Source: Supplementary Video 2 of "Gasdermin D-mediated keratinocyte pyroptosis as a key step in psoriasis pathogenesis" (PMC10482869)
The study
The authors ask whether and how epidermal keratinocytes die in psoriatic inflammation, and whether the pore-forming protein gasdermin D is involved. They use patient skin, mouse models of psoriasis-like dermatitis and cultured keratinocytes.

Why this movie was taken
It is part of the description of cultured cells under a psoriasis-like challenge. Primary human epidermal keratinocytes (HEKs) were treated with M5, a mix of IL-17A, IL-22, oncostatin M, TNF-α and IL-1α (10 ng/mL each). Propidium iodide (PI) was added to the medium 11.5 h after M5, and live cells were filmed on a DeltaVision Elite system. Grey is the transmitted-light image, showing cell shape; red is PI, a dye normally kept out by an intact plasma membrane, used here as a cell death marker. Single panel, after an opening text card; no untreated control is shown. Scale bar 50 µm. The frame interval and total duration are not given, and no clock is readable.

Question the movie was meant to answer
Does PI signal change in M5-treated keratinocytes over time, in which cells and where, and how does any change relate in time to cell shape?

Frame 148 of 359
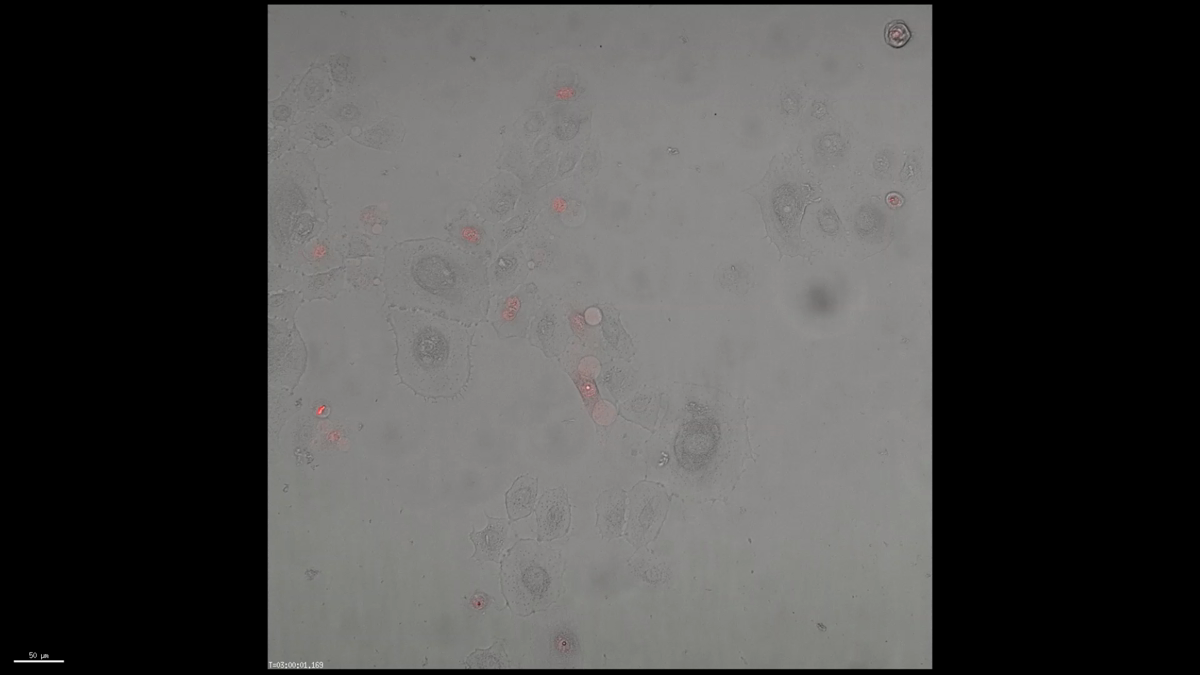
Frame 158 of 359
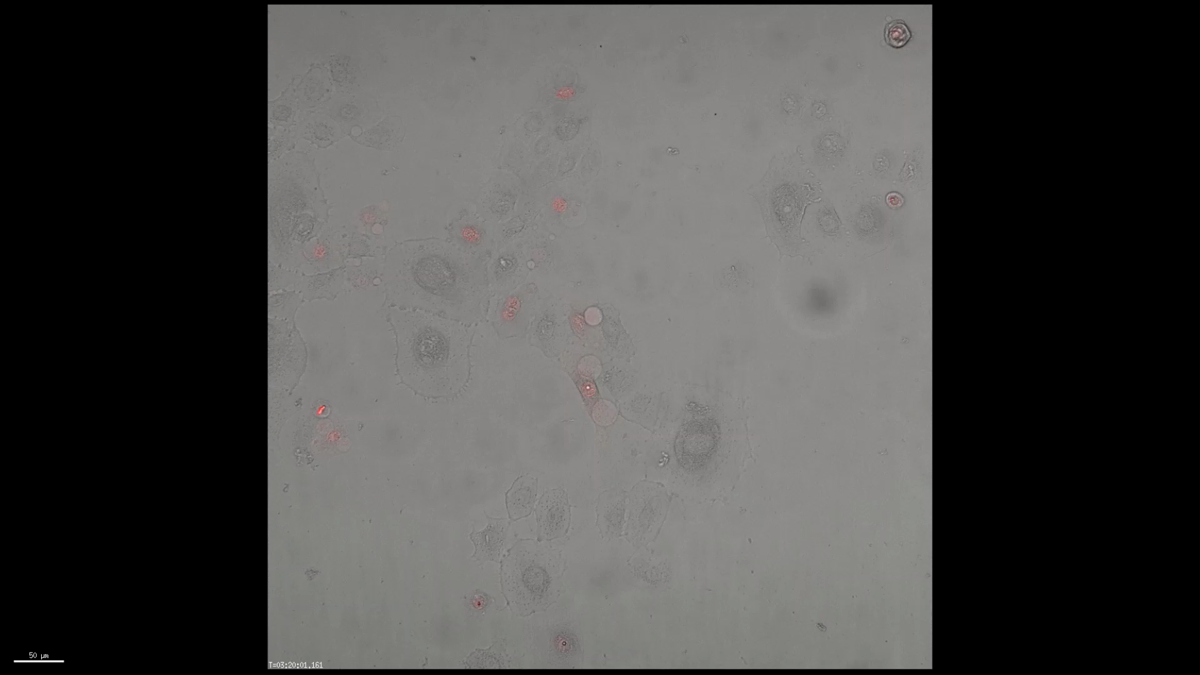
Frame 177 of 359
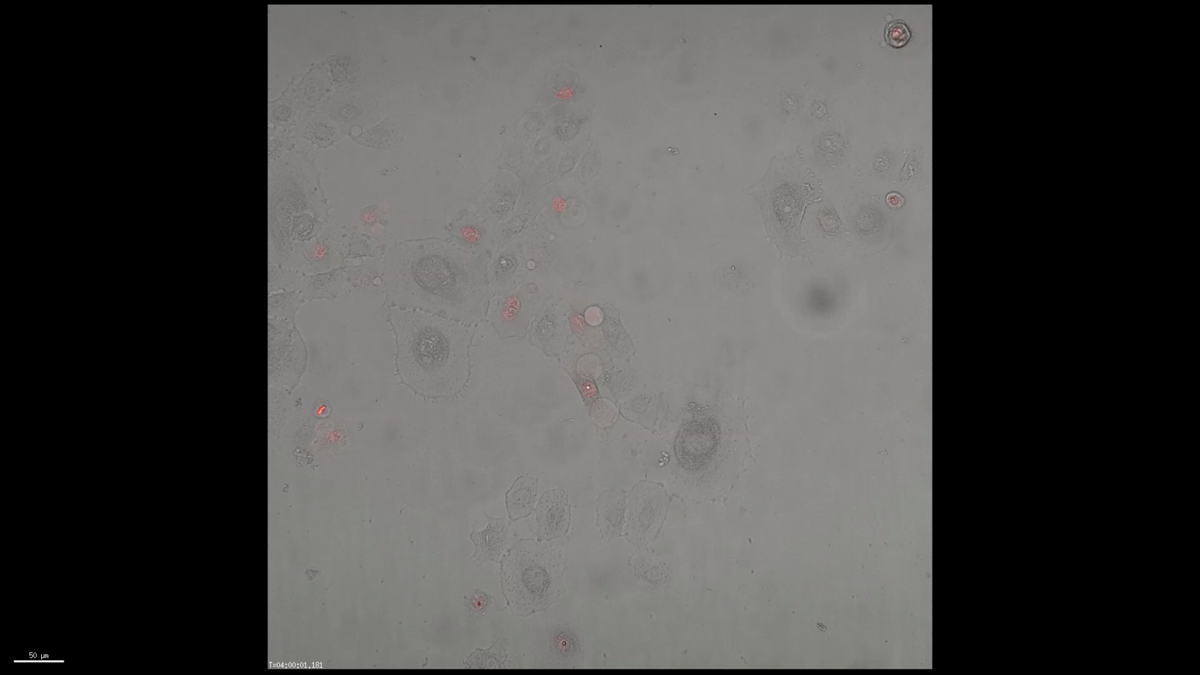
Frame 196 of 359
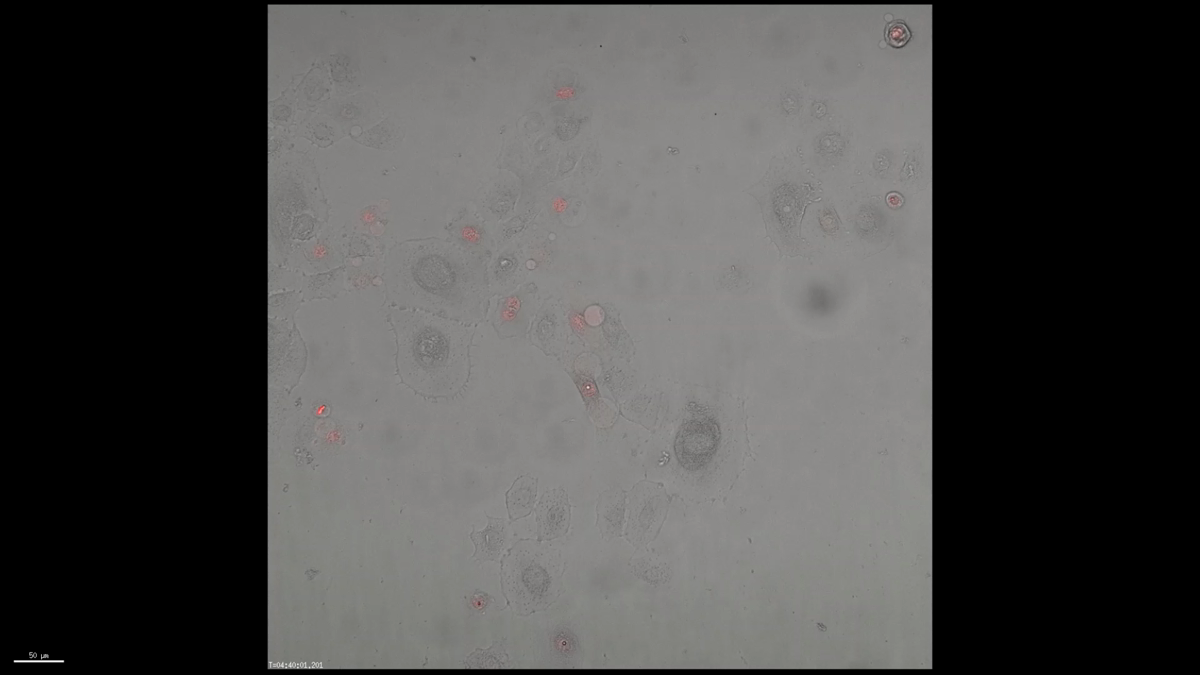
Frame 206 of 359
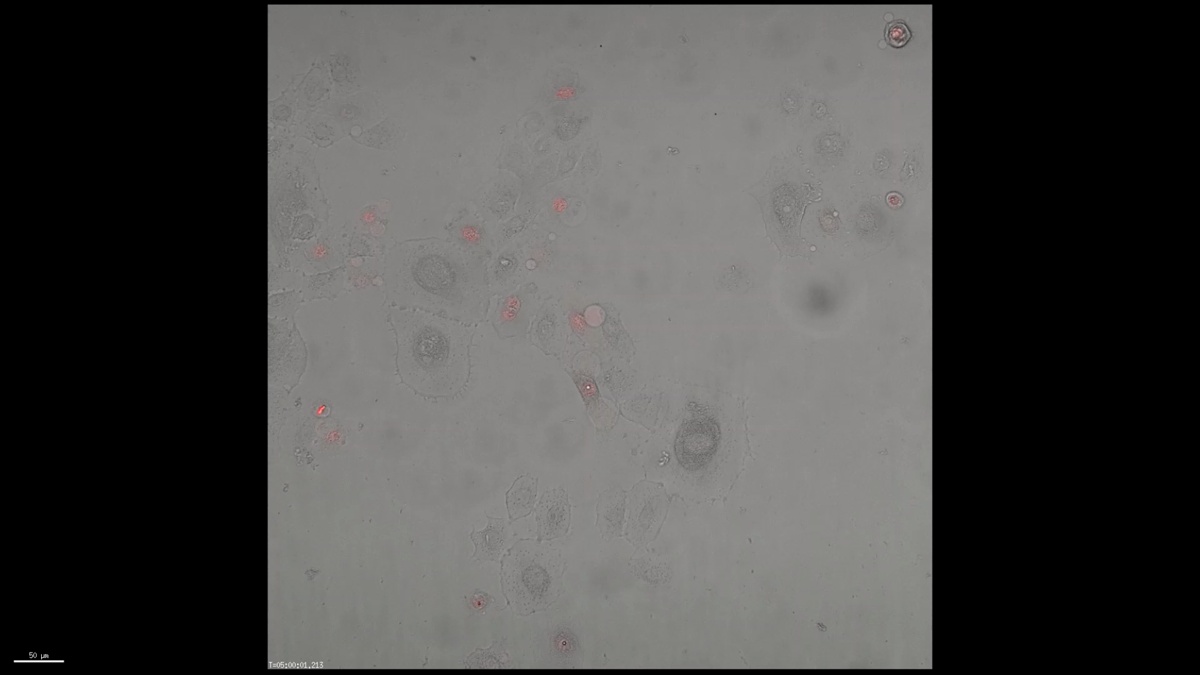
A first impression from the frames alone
The balloon becomes a pale ghost that seems to widen after losing its PI tint. Seen: the PI-tinted lower balloon loses its tint after about frame 158, but a thin, closed-looking outline persists to about frames 302-312. In frames 235-302 that outline looks clearly wider than the tinted balloon of frame 148. It is not recognisable at frame 331. Inference: the envelope may keep expanding for hours while its contents are diluted or lost, so dilution could explain more of the late fading than the notes allowed. The nucleus also dims, so degradation or escape of nucleic acids probably contributes. Known: in other cells, final membrane rupture after pore formation is a separate step that uses NINJ1. The long interval could mean that this step is delayed or occurs without visible collapse.

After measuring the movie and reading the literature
One dying skin cell's emptied bubble keeps growing
In one dying skin cell, a membrane bubble lost most of its red dye in about three hours yet kept its outline and went on widening for about three hours more, while three other fading bubbles nearby disappeared or shrank instead.

The causal tests are missing. No z-stack, membrane dye, gasdermin or NINJ1 loss, or untreated movie is available, so only the sequence of events can be judged.

A spindle-shaped keratinocyte in the central colony puts out two balloons about two hours into filming and takes up PI. The first reader said the lower one loses its tint, remains as a pale outline and widens. That is confirmed. A readable clock gives 20 minutes per time point and ten hours in all. The radius rises from about 10.5 µm at 2:40 to 15.4 µm at 6:00 and 19.4 µm at about 9:00, and one edge can be followed throughout. The outline lasts to frame 350, not 312, and is lost only when the focus returns to the substrate.

The pattern is not general. Of five PI-tinted balloons followed, four faded, and only this one went on growing. Its upper partner stopped at about 14 µm and was lost. Two in the left cluster vanished or shrank. A central neighbour kept its PI while growing.

Dilution does not account for most of the fading. In a fixed area that holds the balloon, PI falls about 31% while the radius barely moves and about 82% by 6:00. Nine of twelve PI-positive spots elsewhere stay steady. Loss of PI-binding material, perhaps RNA, is the simplest reading; leak and breakdown cannot be separated. The red is a compressed overlay, and late values are near the control area, so 'empty' is not proved.

Some measurements go against true swelling. A first tracker gave an uneven late radius, the right edge hardly moves, and the centre shifts downward. Flattening or a changed focal section may explain part of the late widening, although it continues after the focus shift.

In the other movie one of two balloons in a cell grows about threefold in radius over three hours, while its partner fades. It has no PI, so the full pattern is untested there.

NINJ1 remains speculation. An outline does not show a sealed membrane.

The paper's Fig. 2B shows the same cell at 16 h with larger, paler balloons, without comment on fading in the passages read. Fig. 6 gives end-point PI counts only. In macrophages, swelling, leak and lysis are already known to be separable, and balloons last when lysis is blocked. What is left is a single keratinocyte balloon that kept widening for about three hours after losing most of its tint: a modest new case of a known kind.

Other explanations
1. Dilution only, PI content conserved (the first reader suggested it could explain more of the fade): about 8%. For: radius rises. Against: fixed-area PI falls about 82%, quickly at nearly fixed radius; nucleus dims from 23.7 to about 14. Caveat: an overlay black level could hide weak signal; by my arithmetic it would need to be about three times the peak balloon signal.
2. Neighbour's edge or defocus halo: about 5%. Against: continuous rim from tinted balloon to ghost.
3. Flattening, settling or a new focal section widening the outline with no volume gain: about 25% as a main cause of the late widening. For: no z-data, centre shifts, focus changes at 235-253, right edge nearly static. Against: widening of 15.8 to 19.4 px after the shift.
4. Photobleaching: under 5%. Against: stable PI spots.
5. Delayed NINJ1 rupture, or rupture without collapse: cannot be told. An outline does not show a sealed membrane. Disappearance or shrinkage of three other balloons could be rupture or deflation, but focus and crowding also changed.

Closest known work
Nearest: PMC5682879 (opened). Pyroptotic mouse macrophages: death and swelling are separable from lysis, and with glycine smaller proteins escape while the swollen cell keeps large ones. Same: swollen envelope outlasting loss of contents. Differs: macrophages, lysis normally within minutes, and no loss of PI tint in the passages read. Left as new: one keratinocyte balloon, no lysis blocker added, still widening about 3 h after losing most PI tint.
PMC9754625 (opened): glycine or NINJ1 loss sustains ballooned macrophages; no PI fading or hours-long growth in the passages read.
PMC6294780 (opened): macrophages swell before rupture and contract after lysis; differs by continued widening after dye entry here.
PMC3720895 (opened): colloid-osmotic swelling and necrotic blisters after electric pulses.
PMC8293990 (abstract only): osmotic swelling and blebs in pyroptotic astrocytes.
Searches for emptied, lasting balloons in keratinocytes gave no direct match; this is a limited search.

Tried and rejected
Focus step as sole cause of widening: growth on both sides of it. Bleaching: stable spots. Dilution alone: fixed-area PI not conserved. Disappearance at 331: wrong, outline to 350. A general claim of lasting, growing ghosts: rejected, 1 of 5 balloons. My earlier figure of over 90% PI loss by 253: narrowed to about 82% by 244, because later values are near the control and cross the focus shift. Ridge-score fits locked on debris and were replaced. The '5.00-30.00' times printed in a check are time-point numbers, not hours.

